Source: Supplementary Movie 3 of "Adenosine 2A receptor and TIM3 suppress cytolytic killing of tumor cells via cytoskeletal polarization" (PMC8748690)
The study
The authors ask whether the adenosine 2A receptor and the inhibitory receptor TIM3 act directly on the interaction between mouse CD8+ cytotoxic T cells and tumour cells. They use CL4 T cells, whose T cell receptor recognises a peptide of influenza hemagglutinin (HA), and mouse Renca renal carcinoma cells as targets.

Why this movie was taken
It is an example from live imaging of single T cell–tumour cell encounters, used to score T cell shape and behaviour. A CL4 T cell is filmed with Renca cells pulsed with HA peptide, at 37 °C with a 40x oil objective. The image is grey-scale bright-field differential interference contrast (DIC); there is no fluorescent marker. It is a single small cropped panel of 18 frames, with no labels, clock or scale bar seen in the frames checked. The methods give one image every 10 s for 15 min, but the frame interval of this file is not stated. Whether this T cell came from a tumour or from culture, and any treatment, is also not clearly stated.

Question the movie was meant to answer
How do the T cell and the tumour cell behave relative to each other over time?

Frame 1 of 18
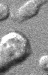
This system is a cytotoxic T cell searching for a target it can recognise. The large, granular cell, by size and texture, is probably a Renca tumour cell, which should display HA peptide on MHC class I. The smaller elongated cell above it is probably a CL4 T cell, although no marker confirms either identity; two further cells are cut off at the edges of the field.

In other work, a searching CD8+ T cell crawls with an actin-driven front and a myosin-rich tail, the uropod. When its receptor binds peptide–MHC, calcium rises and integrin LFA-1 grips ICAM-1. The cell then stops, rounds up and spreads an actin-rich synapse over the target, where it can release perforin and granzymes. Adenosine 2A receptor or TIM3 signalling could weaken this, for example by making the T cell send out off-interface protrusions or slide away, so shape and contact stability are the readouts.

Here the presumed T cell has not yet coupled to the tumour cell: clear background separates them. It already looks polarised, with a thin, low-contrast sheet reaching into that gap, probably a lamellipodium, and a narrow extension at the opposite end that may be the uropod. Direction of travel needs later frames. The tumour cell appears intact, without obvious blebbing.

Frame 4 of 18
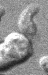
The presumed CL4 T cell has crawled to the tumour cell and is making, or is about to make, first contact. Its broad end leads and its narrow end trails, which supports reading the latter as the uropod. The cell steered on the way: the thin sheet seen at first was withdrawn, the front briefly became blunter with a faint new sheet on its other side, and the body then advanced and bent toward the tumour cell's shoulder. Probably Rac-driven actin assembly shifted to a new part of the front while myosin contraction pulled the rear along.

The wide, flattened front now meets or slightly overlaps the tumour cell's edge, although DIC cannot show whether the membranes are bound. The T cell remains long and curved rather than rounded against its target, so there is no sign yet of a mature synapse. HA recognition may be just beginning, or the cell may only be probing. The tumour cell shifts slightly in outline but appears intact.

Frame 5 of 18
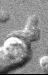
The presumed CL4 T cell has turned first contact into coupling: its front now extends as a thin, curved sheet that follows the tumour cell's near surface well past the original touch point. The authors' description of this movie also places cell coupling at this frame. A sheet that bends to match its target suggests actin assembling along the contact, probably helped by LFA-1 adhesion and perhaps by HA recognition. Coupling alone does not prove recognition: in human cytotoxic T cells, tight couples need actin and contact through the leading edge, but some form without added antigen (PMC12207883).

The rear has moved up and shortened but still sticks out as a tail, and the cell body is bent sharply between tail and sheet. The cell therefore keeps its migratory polarity and has not yet rounded up. The tumour cell's contacted edge has receded while its far edge has hardly moved, perhaps from pushing by the T cell or its own shape change; overlap could contribute. It shows no clear blebbing, so no killing is evident.

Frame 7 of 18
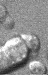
The presumed CL4 T cell, already coupled, has switched from a stretched, crawling shape to a compact one pressed against the tumour cell. It first drew its tail down to a stub while the thin sheet over the tumour cell shortened into a thick, blunt edge. The tail then disappeared, and the body settled as a rounded cap with a broad, nearly straight face against the tumour cell's flank. Losing the uropod while widening the contact is what a stop signal from HA recognition should produce: in other T cells, receptor engagement raises Rac activity, halts crawling and dismantles a stable uropod (PMC2928276). The shape therefore supports a firm couple, although DIC shows neither receptor signalling nor granule release.

The earlier sheet was transient. The body also moved around the flank, and a faint skirt now reaches beyond its far end, perhaps a new lamellipodium, so it may still be sliding. The tumour cell's shoulder has flattened, but there is no clear blebbing.

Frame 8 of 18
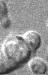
The presumed CL4 T cell stays coupled and rounds up further: its free side is now a smooth dome, no uropod has re-formed, and its inner side still lies against the tumour cell's flank. This fits a stop signal that holds the T cell in place, with cortical tension rounding the body while adhesion keeps the contact. The faint skirt at its far end has shrunk to a short taper along the tumour cell, so sliding that way has not continued; the body sits slightly higher instead.

At the opposite edge of the contact, a small ridge now lies over the tumour cell's shoulder. It could be a new actin-driven T cell protrusion gripping the target, or a ruffle or fold of the tumour cell's own membrane; DIC cannot assign it.

The tumour cell's shoulder looks rounder, but every cell's contrast changed together, so a focus shift may explain much of this. No clear blebbing indicates killing.

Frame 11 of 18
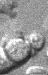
The presumed CL4 T cell holds its place on the tumour cell, moving less than half its own width since it compacted, but the contact itself is being remodelled. It first held a broad face, then tapered along the flank, and now has a rounder body with a narrower contact. At the shoulder end a notch has opened between the cells, while at the far end a small lobe sits wedged against the tumour cell. This lobe is probably a T cell protrusion formed from the taper, though DIC cannot exclude a tumour cell fold. Actin-driven spreading may have eased at one edge while the T cell probes or re-anchors at the other; rounding by cortical tension could also narrow the contact.

The tumour cell is changing too. From frame 9 a low, granular sheet reaches past its old upper edge onto what had been clear background, probably the adherent cell spreading over the glass. The ridge on the shoulder faded, then reappeared with a blurred projection, and may be a fold of the same sheet. There is no clear blebbing, hence no evidence of killing.

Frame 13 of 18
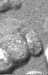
The presumed CL4 T cell rebuilds a broad contact, so the narrowing was a temporary loosening, not the start of detachment. The small lobe at its far end disappeared first, probably drawn into the body or overrun as the body moved that way. The cell then lengthened along the tumour cell's flank and now lies against it along a long, nearly straight interface, with no uropod pointing away. Renewed actin spreading and LFA-1 adhesion would explain this, possibly sustained by HA recognition. Repeated loosening and re-spreading suggests a dynamic couple, although crawling along the target would look similar.

The tumour cell keeps flattening. Its steep upper rim, which gave strong DIC relief, has largely gone, while the granular sheet that first appeared in frame 9 persists, with a very faint arch farther out. Spreading over the glass explains both changes best. The T cell stays sharp, so focus alone is a poor explanation, though a neighbour overlapping the lower side complicates the outline. Swelling cannot be excluded, but no discrete blebs appear, so killing is not established.

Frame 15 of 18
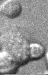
The presumed CL4 T cell gives up its long contact and contracts into a compact, nearly round body, still beside the tumour cell's flank. The shortening is one-sided: the end nearest the tumour cell's shoulder is drawn in by most of a cell width, while the other end advances only slightly. The body's centre has therefore moved about half a cell width away from the shoulder, so the contact site is shifting as well as shrinking. Cortical myosin contraction with loss of adhesion at the retreating end, as in a crawling cell pulling in its rear, probably drives this. No tail or detachment appears, so coupling persists or gives way to crawling along the target; DIC cannot separate these.

The tumour cell's flank and upper margin become less distinct, with granular cytoplasm still visible, while the T cell's outline stays sharp. Continued flattening of the tumour cell fits this better than a focus change alone, although the cells may sit at different heights. The faint arch has faded and no blebs have formed, so killing remains unsupported.

Another cell has extended farther into the field from above, but does not visibly touch the pair.

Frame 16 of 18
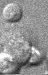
The presumed CL4 T cell is now sliding over its target. In one frame its body moves almost half its own width along the tumour cell's flank, away from the shoulder, so it lies nearly one cell width from the place it held in frame 13. The tumour cell's flank has barely moved, so the T cell is crawling rather than being carried. Its rounded body becomes angular, with a tapered end still near the flank and a broad, soft-edged skirt on the free side. That skirt is probably an actin-driven lamellipodium pointing off the interface, though a change in height or a neighbour's edge could also produce it. In other cytotoxic T cells, such lamellae and movement over the target mark poorly maintained couples (PMC12207883). A cleft separates the two cells at the lower end, but full detachment is not visible.

The tumour cell's flank is again smooth, distinct and convex, while its upper part remains flat and granular. Killing remains unsupported.

The cell above has moved fully into view and rounded up, still apart from the pair.

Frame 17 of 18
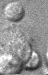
The presumed CL4 T cell has pulled back its off-interface skirt and pressed itself against the tumour cell again, so last frame's apparent weakening did not lead to release. Its free side is now a smooth dome, while its inner face follows the convex flank in a half-moon shape, and the cleft at the lower end has largely closed. Renewed actin spreading and LFA-1 adhesion along the contact, with cortical tension rounding the free side, would explain this, and HA recognition could sustain it.

The contact has moved on as well: the body now sits slightly more than its own width from the position it held in frame 13, while the tumour cell's flank has stayed nearly still. This is the translocation that the authors' description says the movie shows. The T cell stays with its target without holding one fixed synapse site. Crawling around the tumour cell without strong receptor signalling could look similar.

The tumour cell's flank remains smooth and distinct, with no clear blebbing, so nothing here shows killing. The rounded cell above stays separate, and another cell's edge lies beyond the T cell, also without contact.

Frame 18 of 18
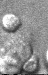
The presumed CL4 T cell is still with its target at the end of the movie, but it keeps translocating. Its body has moved farther around the flank and deeper under the tumour cell's curve, about one and a half cell widths from where it compacted in frame 7, with nearly all of that slide since frame 13. The half-moon has become a teardrop, with a rounded body against the flank and a taper plus a soft-edged sheet trailing back the way it came. Actin-driven advance with a lagging, partly attached rear would explain this, though the sheet could be a new off-interface protrusion. The body now sits in the notch between the tumour cell and its lower neighbour, so it may touch both.

In other cytotoxic T cells, translocation becomes more frequent with weak antigen or after suppression by tumour spheroids (PMC12207883). The behaviour therefore fits an unstable couple, but DIC cannot link it to adenosine 2A receptor or TIM3 signalling.

The rounded cell above has moved more than half its diameter to the tumour cell's upper margin, perhaps touching or overlapping it. With no clear leading edge, it may be drifting rather than crawling. The tumour cell keeps a smooth flank, without clear blebbing, so killing is not shown.

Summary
A cytotoxic T cell finds targets by crawling. HA recognition should make it stop, adhere through LFA-1 and build an actin-rich synapse. Times are frame numbers because the interval is not stated.

The presumed CL4 T cell starts elongated and separate (frame 1), turns toward the presumed Renca cell, reaches it around frame 4 and couples by spreading a thin sheet along it in frame 5, the frame the authors give for coupling. It loses its tail and presses a broad face against the target by frame 7. Until frame 13 it stays within half a cell width of that place, although its contact narrows (11) and broadens again (13). It then translocates: it draws in its shoulder end (14–15), slides along the flank with a skirt off the interface (16), re-forms a broad contact (17) and ends as a teardrop farther around the flank (18), about one and a half cell widths from its frame 7 position. Cycles of actin spreading and myosin contraction, with shifting adhesion, probably drive this.

The tumour cell flattens from about frame 9, putting out a low granular sheet past its upper edge and losing its steep rim. Death is not established.

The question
The movie answers this partly. It clearly shows the T cell approaching (frames 1–4), coupling and compacting (5–7), holding one site while remodelling its contact (7–13), and then sliding over the target without leaving it (14–18). Lasting association with one cell therefore goes with an unstable contact site. In other cytotoxic T cells, translocation and early off-interface lamellae mark poorly maintained couples, and become more common with weak antigen or after suppression (PMC12207883).

The tumour cell stays in place but changes outline. DIC does not show whether HA recognition, calcium signalling or granule release occurred. Cell identities are inferred, and one couple without a known treatment or control cannot test adenosine 2A receptor or TIM3 effects.

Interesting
1. The T cell holds its site for several frames and only then slides (frames 13–18). This could mean fading receptor signalling or adhesion, or crawling on an adhesive neighbour. I am confident of the slide, because the tumour cell's flank barely moves, but not of its cause. F-actin and calcium reporters, with and without HA peptide, would separate these.

2. The tumour cell's granular cytoplasm extends past its old upper edge from about frame 9, and its rim loses relief through frame 17. The target in Supplementary Movie 1 also changes from a steep dome to a flatter, granular shape, so spreading on the glass is more likely than injury, although that target also meets T cells. I am fairly sure of the change, and moderately sure it is spreading. Propidium iodide, a tumour membrane label and z-stacks, with targets lacking peptide or T cells lacking perforin, would test it.

3. A small lobe appears between the cells at frame 11 and is gone by 13. It could be a T cell protrusion probing or re-anchoring, or a tumour membrane fold. My confidence in its owner is low; differently coloured membrane labels would settle that.

